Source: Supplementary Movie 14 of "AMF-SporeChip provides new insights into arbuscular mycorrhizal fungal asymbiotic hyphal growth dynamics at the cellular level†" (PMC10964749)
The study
The authors built a transparent PDMS microfluidic device that traps spores of arbuscular mycorrhizal fungi. Hyphae growing from the spores without a host plant are confined in liquid-filled channels about 10 µm high containing micron-sized obstacles, and are filmed over hours to days.

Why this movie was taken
It belongs to the part on how hyphae behave at physical obstacles. It shows a Rhizophagus hypha (probably R. irregularis; the strain is not certain) near a PDMS obstacle of the open "Pac-Man" design, seen as an outlined disc with a wedge-shaped opening. Single panel, apparently phase contrast, no fluorescent marker; in this study hyphae filled with cell contents and emptied hyphae differ in phase contrast. The printed clock (hh:mm:ss) runs from 00:00:00 to 20:20:00 over 62 frames, about 20 min apart. Scale bar 50 µm.

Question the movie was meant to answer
How do the hypha's tip, shape, position and growth change, if at all, when it meets the obstacle?

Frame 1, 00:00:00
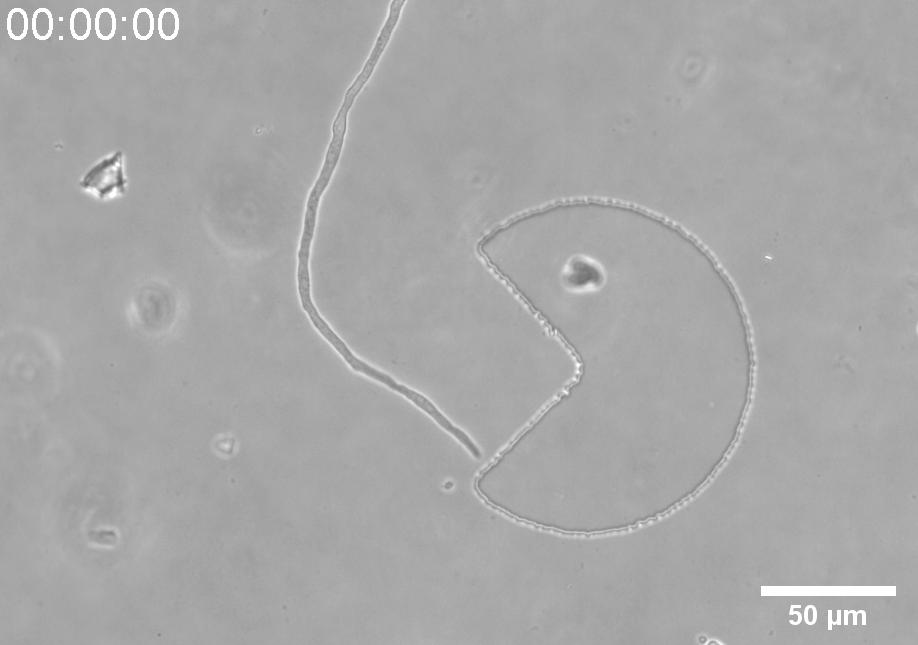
A single hypha of an arbuscular mycorrhizal fungus, probably a germ tube running on spore reserves without a host, has grown up to a PDMS wall. Such hyphae are known to be largely coenocytic: many nuclei, lipid droplets and organelles share one tube, and streaming carries them both ways between spore and apex. At the apex, secretory vesicles deliver membrane and wall material while turgor pushes the soft tip outward; the wall behind stiffens into a slender tube. Because these fungi are obligate biotrophs, growth without a root is limited, and they can relocate their cytoplasm, seal off emptied stretches with septa and sometimes refill them [PMC12712441].

The experiment asks whether a tip meeting a wall stops, slides along it, turns, branches or retreats. Here the hypha, about 4–5 µm wide, looks filled: its lumen is granular along the visible length, somewhat paler in a few swollen stretches, with no visible septum or emptied segment. Its bend lies well before the obstacle, so wall contact there probably did not cause it. The unbranched, tapered apex points almost head-on at the inner face of the lower jaw, with a gap of a few micrometres still between them. One frame cannot show whether it is still extending.

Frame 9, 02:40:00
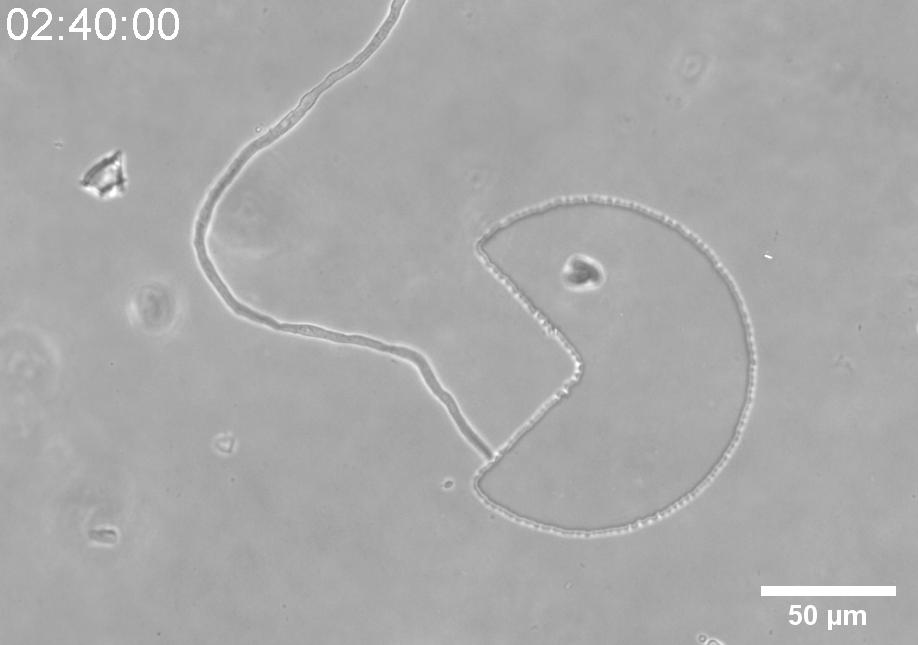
The apex reaches the wall by 00:20 and stays at nearly the same spot, yet the hypha keeps elongating: blocked in front, growth pushes the tube behind it backward and sideways until it buckles. The main bend bows outward by about 40 µm, moving faster after the first hour. Roughly 55–60 µm of tube is added, nearly all of it between a small older kink and the tip, which places the extension at the apical end. A second bend, first seen beside the wall around 01:20, now lies about 45–50 µm behind the tip, carried back as new wall forms ahead of it.

Contact does not slow the hypha; it speeds up. Extension rises from about 0.1–0.15 µm/min around first contact to about 0.5 µm/min in the last hour. Turgor and vesicle delivery therefore probably continue, with the slender, unanchored tube yielding before the apex does. Older wall evidently holds the tube together but fixes neither its position nor its curvature. The cause of the acceleration is not visible; a rising supply of cytoplasm to the tip is one possibility. The tip shows no branching, sliding or retreat, and the lumen stays filled.

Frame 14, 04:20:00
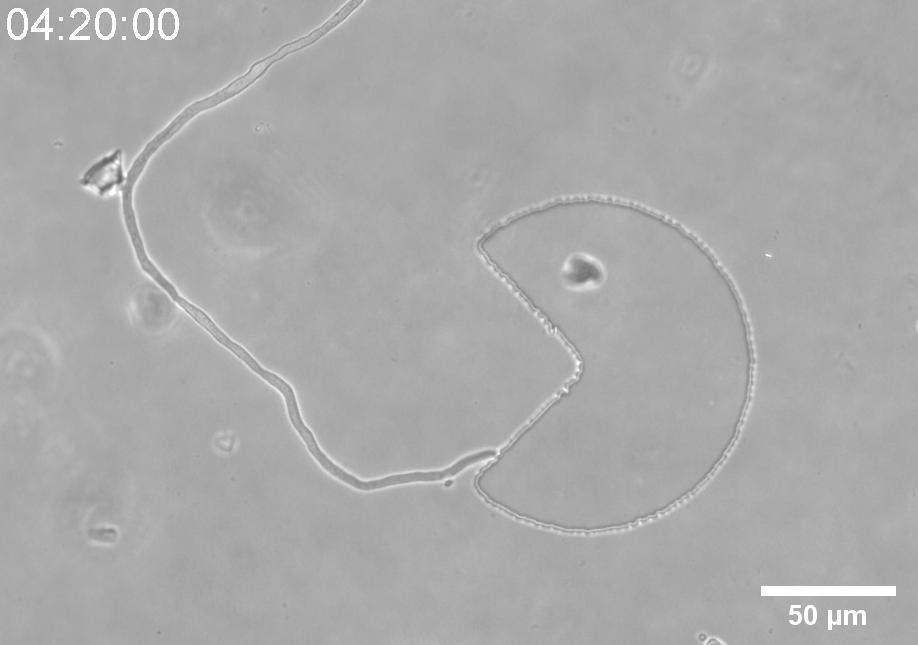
Contact has not stopped the hypha: it keeps building tube at its blocked apical end, adding about 50 µm between the second bend and the tip in 100 min. That is about 0.5 µm/min, the pace it had already reached in the preceding hour. The older stretch between the main bend and the second bend keeps nearly the same length, which supports apical growth rather than stretching of old wall. Vesicle delivery and turgor therefore probably remain adequate, and the lumen still looks filled.

Where the added length goes changes. Between 03:00 and 03:20 the whole proximal tube jumps sideways, by about 17 µm where it leaves the field, and the main bend swings about 13 µm. This is too abrupt to be growth alone, so a support out of view probably slipped and released stored bending. The main bend meets a particle at about 03:40, then stops, and the tube behind it stays put. Later extension instead pushes the distal tube sideways into a new bend that moves back from the wall.

The tip stays within a few micrometres of its contact site while the tube pivots around it, so the nearly head-on apex now meets the wall obliquely, aimed toward the wedge's inner corner. This reorientation is probably largely passive, though active steering cannot be excluded. The tip has not clearly slid or branched.

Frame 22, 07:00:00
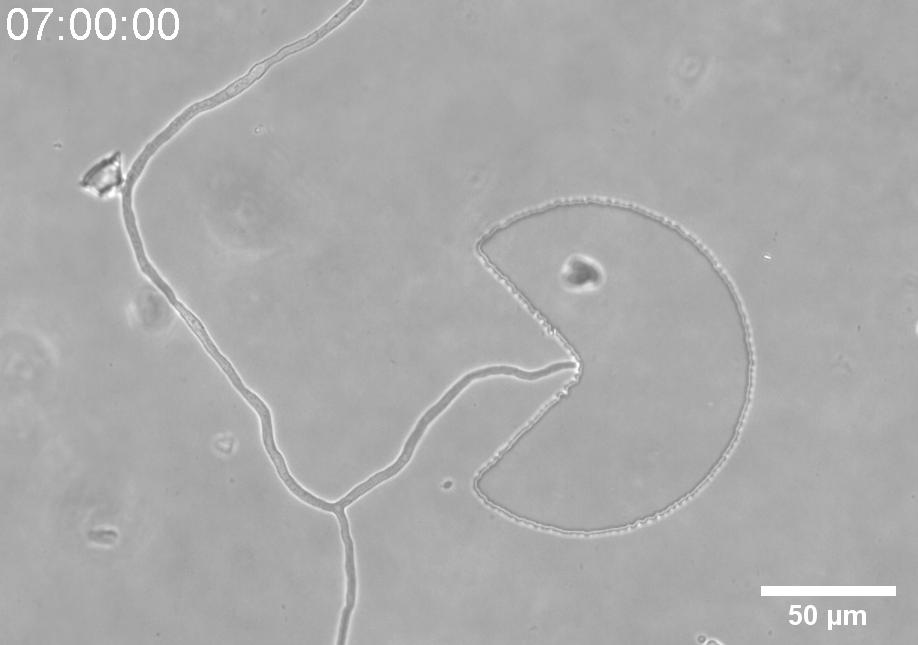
The hypha now grows at two places: its original apex slides along the wall, and a lateral branch opens a second growth axis. With the apex meeting the jaw obliquely, extension carries it about 45 µm to the wedge's inner corner. It catches just short of the corner around 06:00–06:20 while the tube behind it bows, then drops into the corner by 06:40. There it is blocked again, the tube just behind it becomes wavy, and the basal bend is pushed about 8 µm farther back. Roughly 60 µm of tube is added, nearly all distal to a small kink.

The branch emerges between 04:40 and 05:00 on the outer side of the bend, 60–65 µm behind the tip. It therefore began during sliding, before the corner trap. A new polarity site probably recruited vesicles and softened the mature wall locally; bending may have favoured this spot, but ordinary subapical branching is possible. The branch extends at about 0.3–0.4 µm/min at first and about 0.55 µm/min after 06:00, reaching the field edge at 06:40. Meanwhile the original arm adds about 0.35 µm/min, less than before branching, perhaps because resources are shared or because the corner resists it. Both arms look filled.

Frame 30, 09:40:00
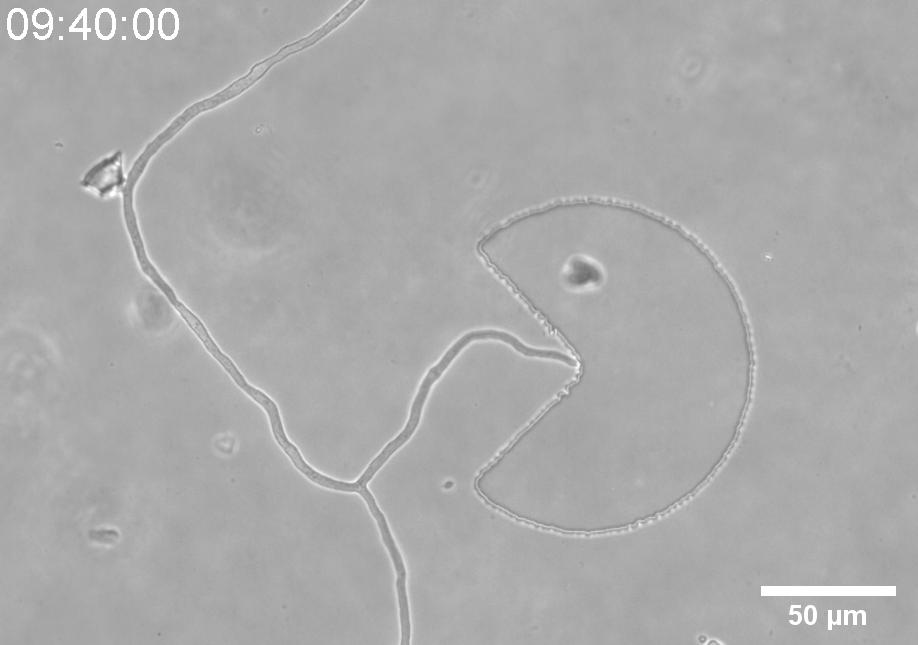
The apex trapped in the wedge corner has stopped extending measurably. The arm from branch junction to tip stays about 105 µm long from 07:00 to 09:40, whereas it lengthened readily before. The lumen still looks filled, with no visible septum, so this is growth arrest without visible cytoplasmic retraction. Vesicle delivery at this tip has probably fallen, or turgor no longer overcomes the confinement. Resources may now favour the lateral branch, but its tip is out of view.

The hypha does change shape, and suddenly. Between 07:20 and 07:40 the junction jumps about 12 µm and the trapped arm arches toward the upper jaw, pivoting at its tip, after which both hold still. The branch is driven backward in the same step, so that about 11 µm more of it lies in view. Where it leaves the field it swings about 23 µm toward the obstacle side in all, in shrinking steps that end by about 09:00. Because neither the arm nor the main tube between particle and junction lengthens, this is passive bending. The backward shift suggests that the branch met an obstacle out of view and pushed back on the junction; fluid movement or release of stored bending could also explain it.

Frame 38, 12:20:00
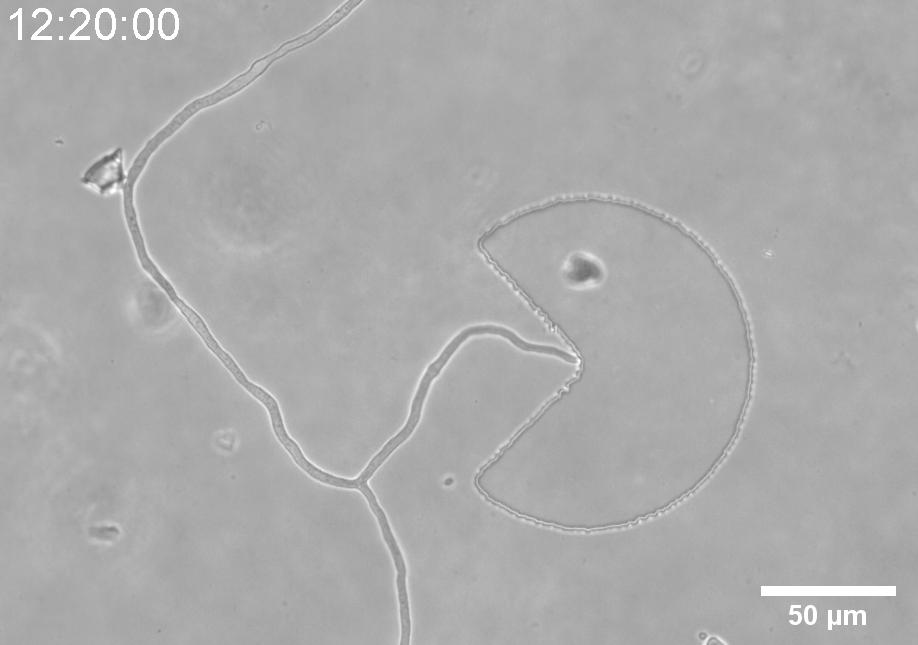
The hypha stays arrested but filled. From 09:40 to 12:20 the arm in the wedge corner neither lengthens, bends further, slides nor branches, and the small displacement at the end is shared by the obstacle, so it is not hyphal movement. Measurable extension has now been absent for more than five hours.

The lumen remains uniformly grey, with no visible septum or cleared stretch, so the trapped arm has not been abandoned in the way emptied hyphae are. It probably keeps its cytoplasm and at least some turgor while exocytosis at the apex is low. Frames 20 min apart cannot show whether streaming still reaches it.

The junction and the visible part of the branch also hold still, so there is no sign of continued pushing from a blocked branch tip. The branch may be extending freely out of view, which would leave its older tube stationary, or it may have stopped too; these frames cannot separate the two.

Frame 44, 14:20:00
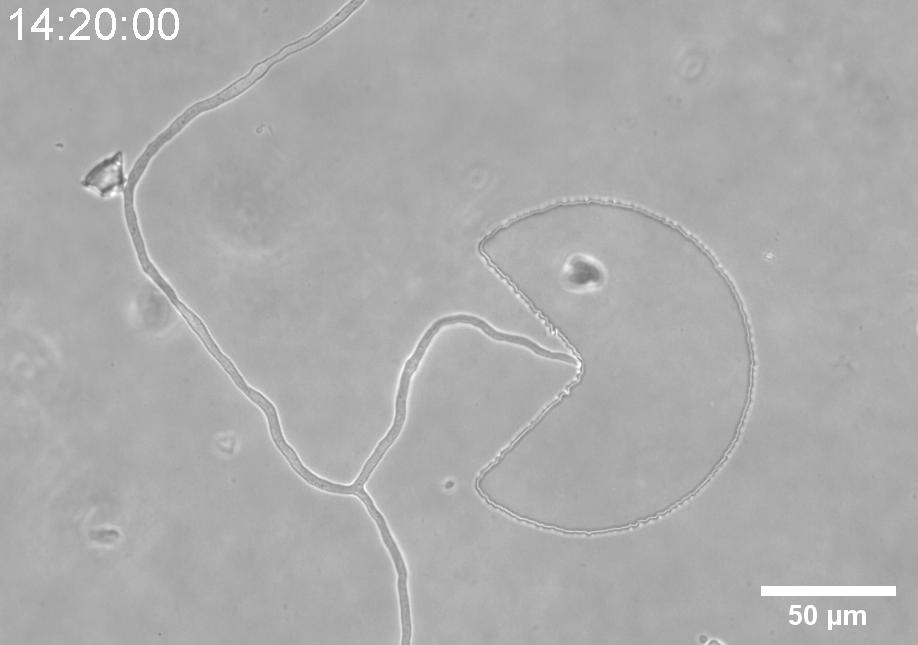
The apex in the wedge corner has resumed growth, so the earlier arrest was a long, reversible pause. The arm from junction to tip lengthens from about 107 to 120 µm. Nearly all of this gain lies between the distal kink and the tip, while the spacing between older kinks hardly changes, which is the signature of apical wall addition rather than stretching or passive bending. It begins weakly around 12:40–13:00 and is fastest in the last 40 min, at about 0.2 µm/min.

The tip stays wedged, so new tube again pushes the arm backward: the arch shifts about 11 µm, away from the corner and toward the upper jaw, while the junction moves only about 2 µm and acts as the far anchor. Even the fastest rate is still well below that before trapping.

The retained cytoplasm probably allowed this restart. The main tube near the particle darkens slightly over the same hours, as it would if denser cytoplasm were moving in, but the change is small and focus may contribute. Renewed vesicle supply or turgor may have triggered growth, perhaps through changed demand from the unseen branch tip, but these frames cannot identify the cause. The apex has not turned or branched.

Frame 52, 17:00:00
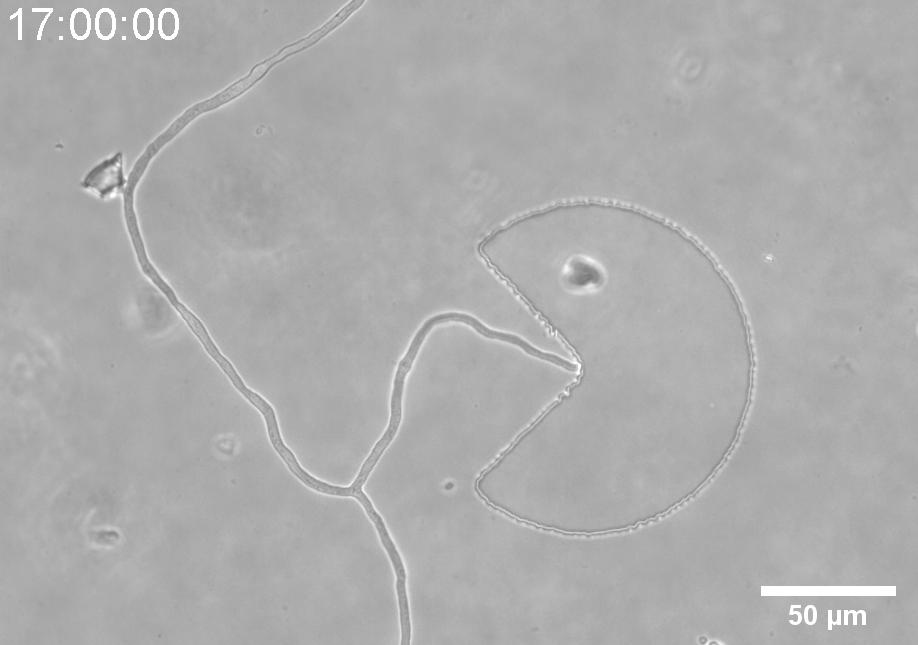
The trapped apex's restart is already over: growth stops without the hypha escaping the wedge corner. The arm from junction to tip gains only about 3 µm, reaching roughly 123 µm, and all of this comes by 14:40, as the arch shifts about 3 µm farther from the corner. From 14:40 on, the arm holds its length and shape. The new tube again seems to be taken up by backward displacement, while the apical end stays within a few micrometres of where it was.

This trapped tip has thus grown once since its first arrest, for somewhat under two hours, and stopped again. Vesicle supply or turgor may have risen only briefly above what confinement demands, or contact may have damped exocytosis again after the advance; the frames cannot distinguish these. The apical part of the arm stays dark and filled, with no visible septum or new branch, so the arm probably keeps its capacity to restart. The base of the arm beside the junction looks a little paler than before the restart, perhaps from vacuoles or shifted cytoplasm, but it does not look emptied. The junction and visible lateral branch barely move, giving no clue to how the unseen branch tip is faring.

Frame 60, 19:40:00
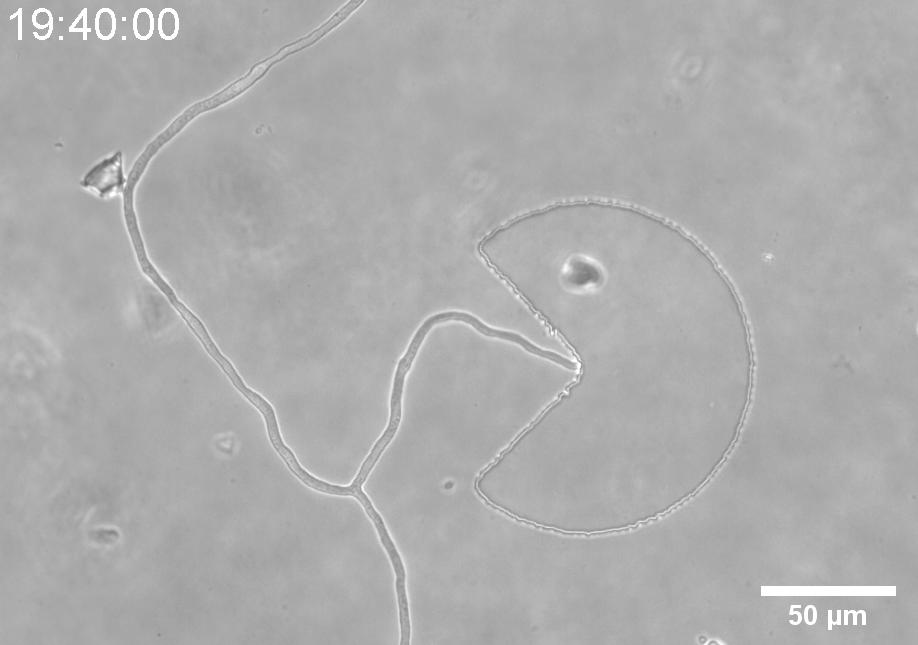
The hypha is at rest again: the apex stays wedged in the corner, and the arm from junction to tip neither lengthens measurably nor changes its arch, while the junction and visible branch hold still. This second pause has now lasted about five hours, since 14:40. The earlier one lasted nearly six before growth resumed, so the present arrest need not be final.

Arrest still comes without visible withdrawal. The trapped arm stays filled, and no septum or emptied stretch is evident. In the main tube near the particle, the slight darkening seen around the restart has faded back to about its earlier tone. This fits cytoplasm still being moved around, although slight focus changes could contribute and 20 min spacing cannot show streaming directly. The fungus is probably maintaining this arm with little net wall addition, rather than recycling its contents elsewhere.

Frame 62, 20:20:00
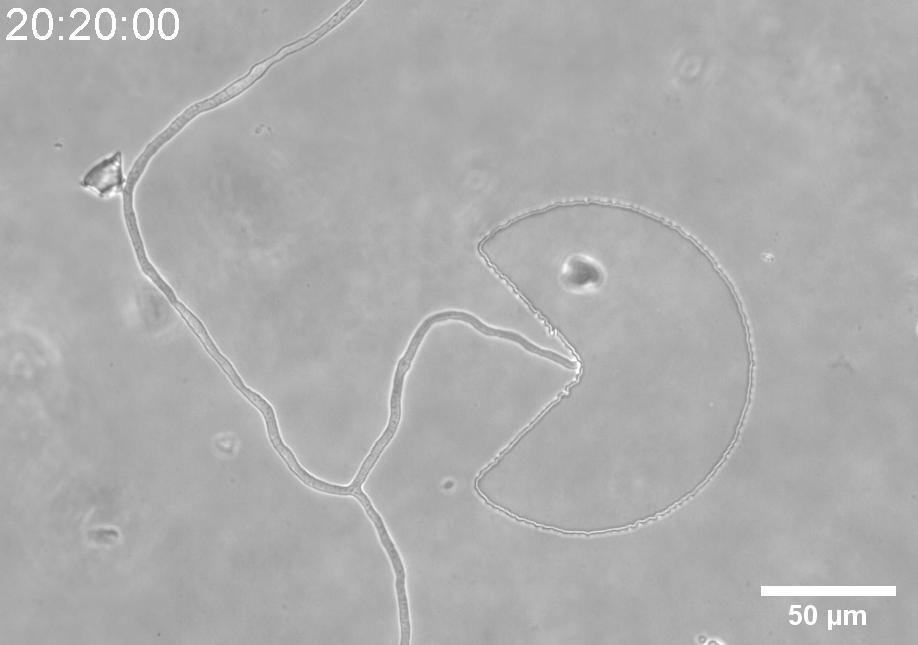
The hypha ends the recording as it was, filled and at rest: the apex stays in the wedge corner, the arm behind it keeps its length and arch, and the junction and visible branch do not move. The second pause has now lasted about 5 h 40 min, roughly as long as the first, so the movie ends without showing whether this tip could restart again.

The main tube between particle and junction looks slightly paler in places, but by no more than its earlier frame-to-frame variation. With no septum visible, this is more likely shifting cytoplasm or vacuoles, or a small focus change, than emptying.

Over the whole movie, the blocked tip kept extending, buckled its own tube, slid into the corner, then mostly stalled. It never turned out or retracted. The lateral branch gave the fungus another growth axis, although whether contact induced it remains unproven.

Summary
A hypha, probably a germ tube, grows from spore reserves: vesicles supply its apex, turgor pushes it forward, and the older wall holds the tube together. The apex reached the lower jaw by 00:20 and kept building tube, speeding up from about 0.15 to 0.5 µm/min by 02:40 and holding that pace to 04:20. Blocked in front, the slender hypha buckled backward; its proximal tube slipped sideways abruptly between 03:00 and 03:20, and its main bend met a particle at about 03:40. The buckling tube swung the apex oblique to the wall.

Between 04:20 and 06:40 the tip slid about 45 µm into the wedge corner. A lateral branch emerged during that slide, between 04:40 and 05:00, and reached the field edge at 06:40. The trapped arm then stopped lengthening, was displaced passively in one step between 07:20 and 07:40, and stayed about 105–107 µm long until about 12:40–13:00. It restarted, reaching about 123 µm by 14:40, and rested again until 20:20. It stayed filled, with no visible septum. Turgor and vesicle supply are inferred.

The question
The movie answers partly. Contact did not stop this hypha: the tip stayed near its contact site while new tube buckled behind it (00:00 versus 04:20). It then slid to the corner and mostly stalled (12:20), restarting once (by 14:20) before resting again (17:00, 20:20). The apex stayed slender, without visible swelling, splitting or retraction. In Neurospora, near head-on collisions split the apex in two [PMC6613077]; here buckling turned the apex oblique instead. Its change of direction was probably largely passive, caused by the moving tube, though active steering cannot be excluded. Growth also continued through a subapical branch. One hypha, with almost no free growth recorded before contact and no contact-free control, cannot show whether contact caused the speeding up, the branching or the stall.

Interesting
1. The trapped arm paused for nearly six hours, stayed filled, then restarted for under two hours. In another movie of this study, a hypha caught in a corner instead emptied and faded to faint walls before refilling. Arrest and cytoplasmic retraction may therefore be separate decisions. The pause is clear; its cause is unknown. Fast imaging of streaming, with vesicle and nuclear dyes, could show whether supply falls before arrest and returns before restart.

2. The branch arose on the outer side of a bend, and the old apex stalled after the branch grew out. Curvature may favour new polarity sites, and the two tips may compete for resources. I am unsure: this is one branch, and the corner alone could explain the stall; in other fungi, blockage in corners is followed by branching, buckling or growth arrest [PMC12109565]. Bending hyphae without blocking their tips would test the first idea; ablating the branch tip would test the second.

3. The tube buckled before the apex gave way, so free length and side supports may decide where growth goes and how hard the tip can push. The two sudden shifts, at 03:00–03:20 and 07:20–07:40, suggest that force is stored and released along the tube. I am fairly confident of the buckling, less of its importance. Channels with different widths or flexible pillars could measure tip force, and severing a bent tube would show whether its bends are elastic or fixed.

